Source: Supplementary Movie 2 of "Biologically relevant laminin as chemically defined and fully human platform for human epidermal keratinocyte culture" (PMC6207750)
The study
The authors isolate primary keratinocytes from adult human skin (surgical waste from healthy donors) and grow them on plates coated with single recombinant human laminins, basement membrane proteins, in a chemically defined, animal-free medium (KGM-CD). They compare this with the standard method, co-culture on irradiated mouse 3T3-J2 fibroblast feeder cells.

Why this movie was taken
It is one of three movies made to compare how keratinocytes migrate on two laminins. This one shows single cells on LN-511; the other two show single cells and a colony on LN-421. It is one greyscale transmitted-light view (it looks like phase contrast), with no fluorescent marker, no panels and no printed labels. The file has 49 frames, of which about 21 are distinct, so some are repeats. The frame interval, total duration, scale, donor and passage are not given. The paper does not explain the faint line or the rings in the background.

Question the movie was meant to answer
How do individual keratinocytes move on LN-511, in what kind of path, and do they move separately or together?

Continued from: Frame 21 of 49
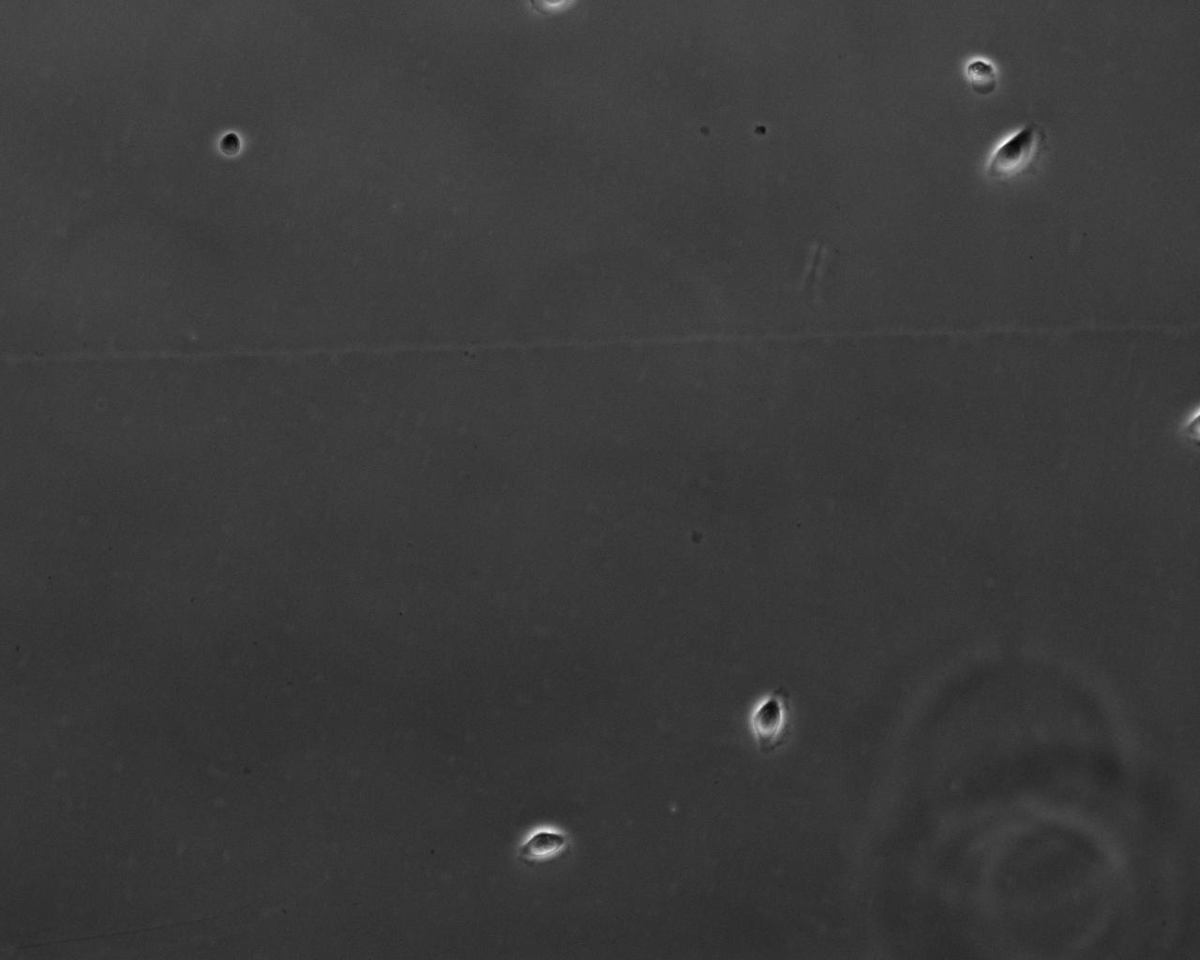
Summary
Isolated human keratinocytes on LN-511 work as self-contained crawling machines. A broad front, probably built by actin assembly and gripping laminin through integrins, advances while myosin contraction probably pulls in the rear. In frames 1–12, most cells glided with their long axis across the path, some with a visible lamella along the forward flank. The right cell rounded at frame 3 and re-spread at frame 4. Two cells passed within about a body length by frame 7, and another pair came nearly or actually into contact at frame 8 and had parted by frame 9.

One glider curved gently, rounded up by frame 14 and divided by frame 15. Its daughters separated by frame 16, crawled by frame 17 and were broadside gliders by frame 18, then parted and left over different edges (one leaving at frame 22, the other gone by frame 25). Another glider met the stationary round cell at frame 20, left it at frame 21, turned about 75 degrees around frame 22 and again near the lower edge around frames 28–30, and was gone by frame 32. For several frames only the round cell remained in the interior. A new cell then glided broadside almost straight from frame 42 to frame 49. All 49 frames are distinct. Without a frame interval or scale I can give neither real durations nor speeds.

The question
The movie answers this clearly for path and independence, though from few cells. Individual keratinocytes on LN-511 travel far, mostly along straight or gently curving paths: for four of the gliders that could be followed for several frames (two early cells, frames 1–13, and the two daughters, frames 16–21), net displacement was about 96–98% of path length. The second late glider was less straight, about 70% over frames 19–31. They move separately: cells passed each other (frame 7), left close encounters (frames 9 and 21), and even sisters parted (frames 15–25). Exceptions are the round cell, which never migrated, and the cell at the upper edge, which stayed in one place through frame 34 while extending small fringes, moved fully into view, rounded, at frame 35 and was gone at frame 36.

The answer is only partial for contact behaviour, because encounters were few, one met the view's edge and another involved an unspread cell. In the companion LN-421 movie, two founder cells and their descendants stayed within about a body length of their starting places through 49 frames, and daughters remained touching. That contrast fits a laminin effect, but with one small field each and unstated scale and interval it cannot prove LN-511 causes the behaviour.

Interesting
First, the cells glide broadside like fish keratocytes (frames 2–12, 18–28 and 42–49). This could mean that actin assembly and adhesion are balanced along a wide front. In keratocytes, a broad fan shape and fast travel go with intermediate adhesion strength (PMC3086868); whether LN-511 gives these cells such adhesion is a guess. I am confident of the posture, less so of the mechanism. Live actin and paxillin imaging, with Arp2/3, myosin or integrin α3/α6 inhibition, would test it.

Second, a daughter's polarity was rebuilt within about three steps of division, and the sisters separated (frames 15–18). Either inherited cues or fresh symmetry breaking could set their similar first headings. The division is certain, but one case cannot show inheritance. Tracking many divisions with a Rac or Cdc42 sensor would help, as would blocking integrins at mitotic exit.

Third, speed differed between cells. The daughters covered roughly twice the distance per frame that their parent had over most of its run, but the parent itself quickened by about 40% before rounding, and in the opening frames the right cell already moved about 1.7 times as far per frame as the parent. The last glider was slower than the daughters again. Cell-to-cell variation is therefore enough to explain the daughters' pace, and a changed interval or an effect of small size is possible but not needed. My confidence is moderate; timestamped tracking with cell area and cell-cycle reporters would separate these.

